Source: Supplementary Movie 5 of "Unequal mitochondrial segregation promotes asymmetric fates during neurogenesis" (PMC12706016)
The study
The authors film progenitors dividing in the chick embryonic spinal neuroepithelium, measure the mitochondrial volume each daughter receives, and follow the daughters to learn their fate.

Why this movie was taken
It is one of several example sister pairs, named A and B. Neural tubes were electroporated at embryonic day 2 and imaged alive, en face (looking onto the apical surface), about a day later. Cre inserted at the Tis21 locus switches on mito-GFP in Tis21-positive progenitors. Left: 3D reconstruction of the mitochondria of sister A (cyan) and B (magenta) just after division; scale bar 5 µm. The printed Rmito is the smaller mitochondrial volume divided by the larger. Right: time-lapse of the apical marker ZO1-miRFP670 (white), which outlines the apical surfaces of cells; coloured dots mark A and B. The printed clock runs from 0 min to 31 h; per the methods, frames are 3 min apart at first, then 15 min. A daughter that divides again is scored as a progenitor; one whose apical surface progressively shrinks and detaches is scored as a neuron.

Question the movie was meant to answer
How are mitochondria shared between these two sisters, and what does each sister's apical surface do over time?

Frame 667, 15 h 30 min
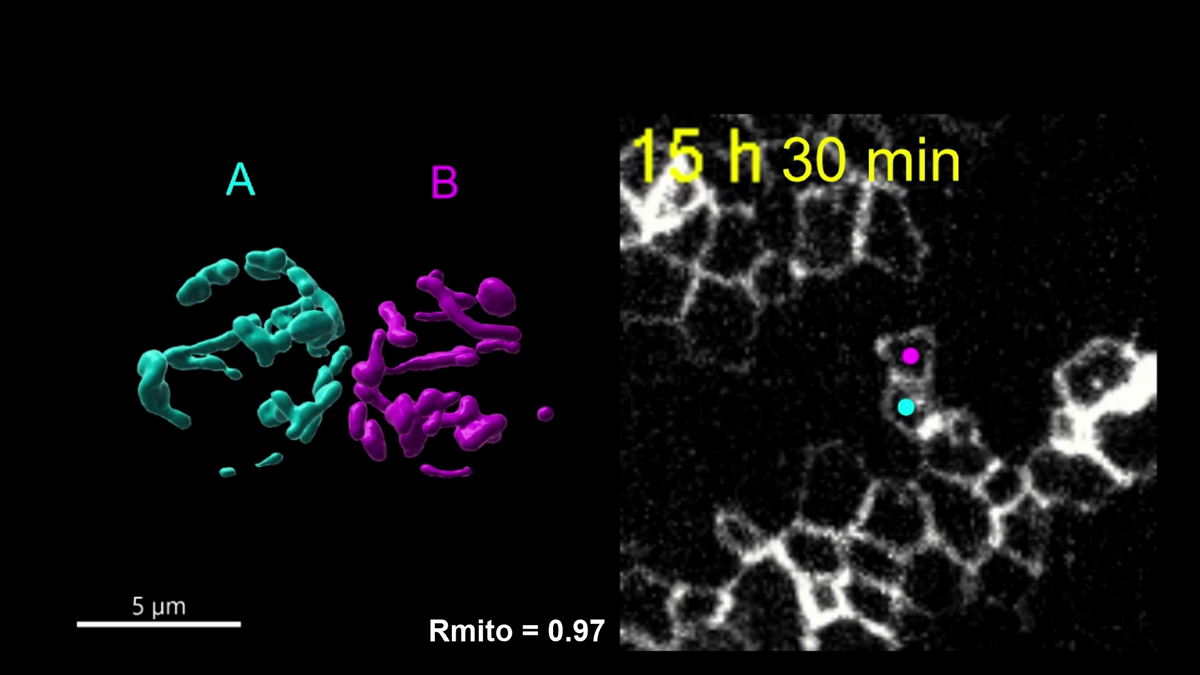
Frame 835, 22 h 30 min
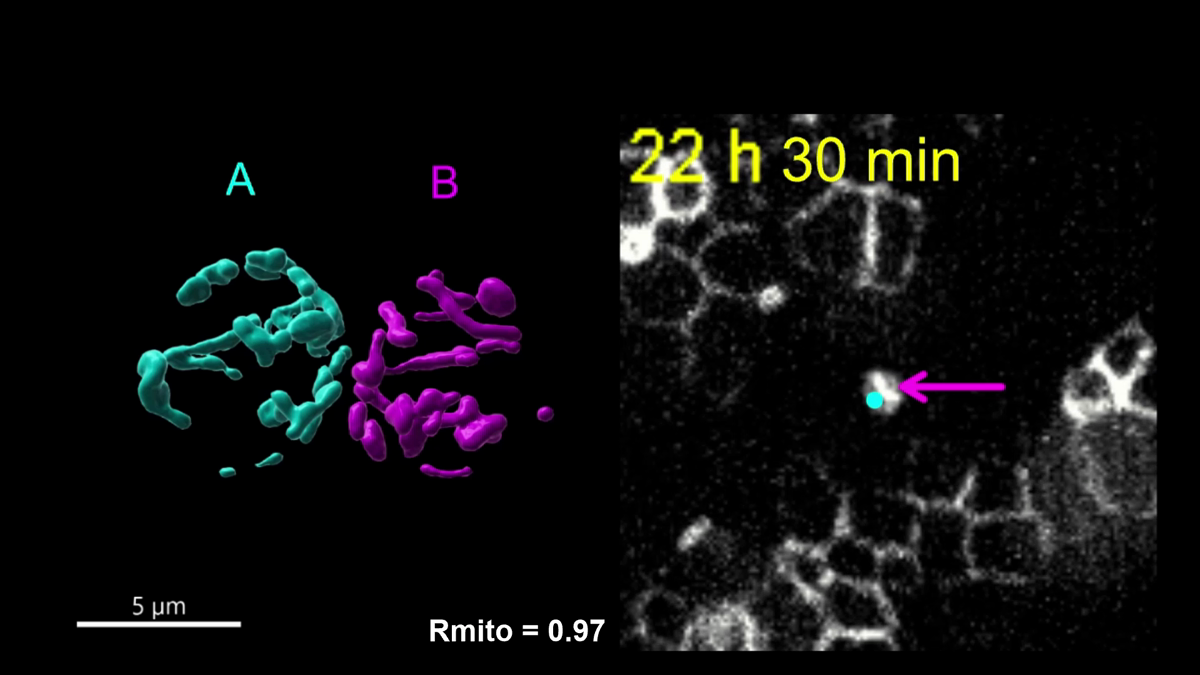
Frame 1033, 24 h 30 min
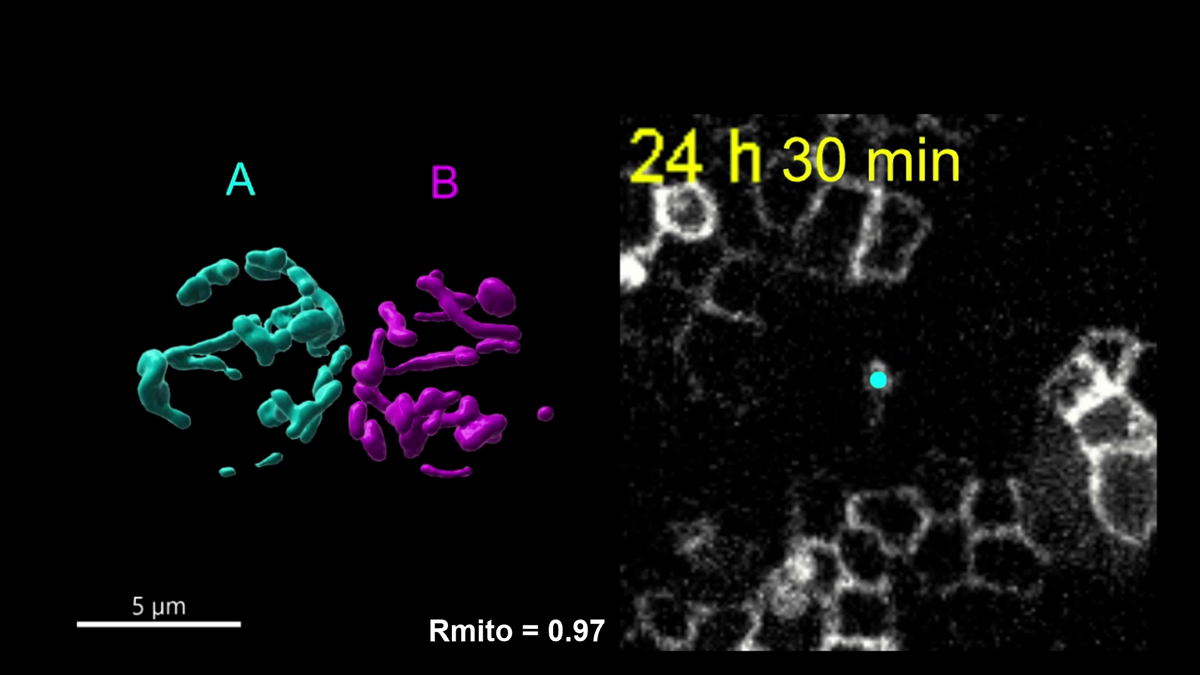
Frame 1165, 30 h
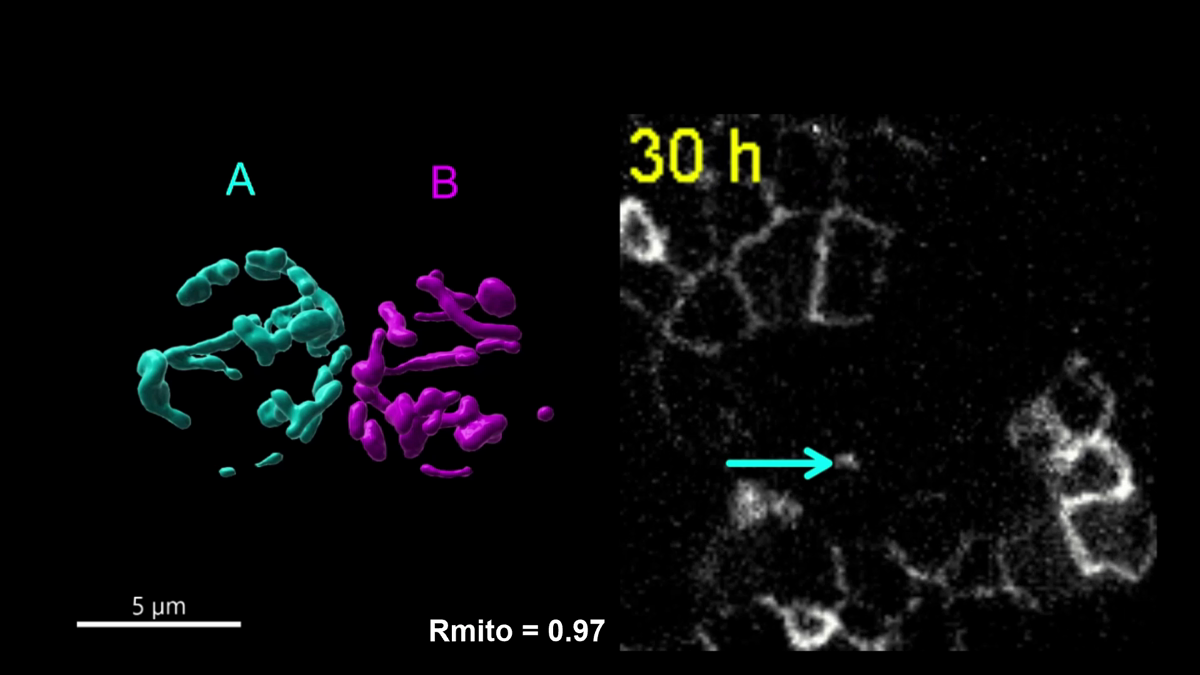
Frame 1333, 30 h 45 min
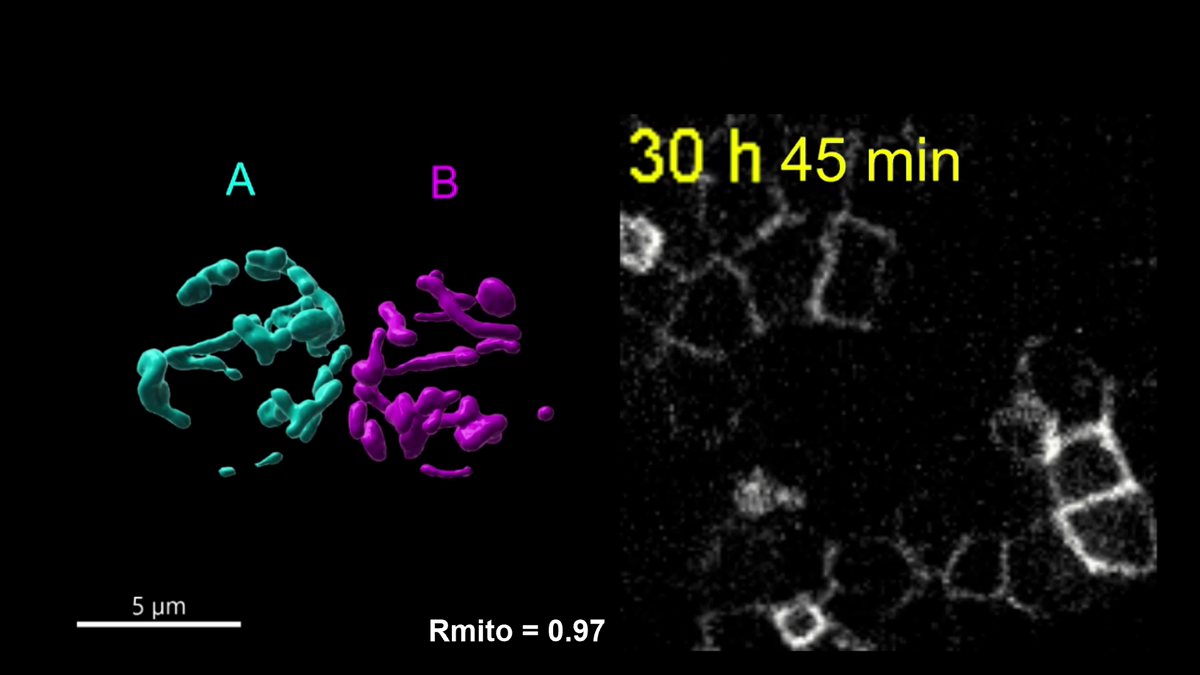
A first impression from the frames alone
A's closed apical point lingers for more than five hours while some neighbours lose theirs within about one to two hours. Seen in frames: A has no lasting opening after 22 h 30 min, yet a ZO1 point persists until 30 h. The notes record a dense-cluster face that closes by 17 h 45 min and is gone by 19 h 45 min, and the tiny face beside A that is a spot by 19 h and gone by 20 h. Inference: closing the belt and dismantling it look like separately controlled steps, with the second very variable even between sisters with nearly equal mitochondrial volume. The lingering point could be a held junction, a retained cilium or centrosome-linked tip, or a remnant left on neighbours after the cell body has gone.

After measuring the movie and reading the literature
Newborn neuron's shrunken apical tip lingers for hours
After a newborn neuron's surface patch shrinks to a dot too small to resolve, the dot can stay for hours and then vanish within 15 minutes, but whether it is truly closed and still attached was not tested.

Not tested, because the movies carry only ZO1 seen from above: whether a cell process still reaches the lingering point, and whether the belt is truly closed.

When a spinal progenitor's daughter becomes a neuron, it shrinks its apical face and then lets go of the surface. The first reader proposed two separately timed steps, because sister A's point stays for more than five hours.

The persistence is real. After B's share of the patch fades at about 24:15, one compact ZO1 spot is seen at every time point to 30:00 and is lost at 30:15. Bright pixels fall from 137 to 0 in one interval while the field changes only from 112 to 107, so bleaching or general focus loss does not explain it.

Closure is uncertain. A drawn dot hides A's face until 27:45, and the sisters form one blob until about 24:00. Uncovered, the spot is about as wide as a single junction, so a tiny ring would look the same, and at 29:30-29:45 it widens and loses its bright centre. The safe statement is a resolution-limited point for about 5.75 h, 2 h of it uncovered.

The comparison is weak. The dense-cluster neighbour still has a pore after 17:45, and the tiny face beside A is a clear spot in one frame only. Another isolated profile persists about ten hours and fades gradually. In Movie 3 the labelled neuron B is filled from about 20:00 and lost at 25:00, 2 h of it uncovered, still joined to junctions. Two unlabelled faces there take about one to two hours, and one that looked solid showed a ring again first. So lingering is seen in 2 of 2 labelled neurons that can be followed singly, but uncovered frames do not prove a several-fold spread.

I favour a tip still held after constriction (about 55%). Continued shrinking or flickering below resolution is the main rival (about 35%); a shed remnant or a swap of A and B are less likely.

The paper shows these spots in Supplementary Fig. 4c and dates delamination at 24 and 28 h, though A's spot is lost at 30:15 in the movie. I found no dwell time reported. The order itself is published: in chick neural tube the apical face shrinks first and N-cadherin falls later, and the two can be uncoupled. Zebrafish forerunner cells also keep long-lasting ZO-1 points. What is left as new is a per-cell duration in two neurons. Nothing here links it to mitochondria.

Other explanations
1) No separate second phase: the face goes on shrinking, or opens and closes slightly, below the resolution limit (about 35%; could coexist with attachment). For: width equals a junction, possible ring at 29:30-29:45, a neighbour that showed a ring again. Against: size and brightness hardly fall from 28:30 to 29:15 before the one-step loss.
2) Shed apical tip or remnant on neighbours after the cell has left (about 15%). For: chick neurons shed ciliary/apical membrane at abscission; A's neighbours carry no visible ZO1, so attachment cannot be seen. Against: holds its place for hours; Movie 3 B stays joined to junctions.
3) Label swap: the late spot is B's or the shared A/B junction (about 10%, overlapping the others). For: one blob until about 24:00. It changes which sister lingers, not that a point lingers.
4) Focus or bleaching as the cause of A's final loss (<5%). Against: field nearly unchanged across 30:00-30:15. Haze is a real concern for the dense-cluster neighbour.
5) Fast neighbours are dying cells: Methods exclude abrupt detachments as probable death; not excluded for unlabelled cells.

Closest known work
Nearest: PMC5945229 (opened). Chick neural tube with ZO1 reporters: prospective neurons reduce apical area first and lower N-cadherin only later; Notch blockade and Shroom3 or RII-C1 uncouple the two. Same: constriction and junction dismantling are ordered and separable. Left as new: per-cell live time that a ZO1 point persists, in 2 labelled neurons.
PMC5653239 (opened): live chick slices; constriction precedes centrosome movement and abscission; with taxol some cells constrict yet stay attached. Differs: drug and Neurog2 conditions, side view.
PMC8460252 (opened): zebrafish dorsal forerunner cells constrict and keep long-lasting ZO-1-rich point contacts. Differs: species and tissue.
PMC7252506 (opened): ciliary membrane shed at apical abscission; basis of the remnant rival.
PMC7892903 (opened): review. PMC12852696 (opened): no relevant hit. PMC4066580 (Das and Storey 2014): not available.

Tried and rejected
Bleaching or global focus as cause of A's final loss: rejected by the field brightness control. Repeated frames: the caption holds at 24:15 and 30:15 repeat, so dwell was counted on the printed clock. Intensity across 27:45/28:00 not compared, because removing the dot uncovers pixels. Dense-cluster neighbour as a fast exit: rejected. Size in um not given: the 5 um bar belongs to the left panel. Sister B's own dwell in this movie (about 2 h) not used as a comparison, because its signal cannot be separated from A's before 24:00. Mitochondrial link: not testable with one pair.

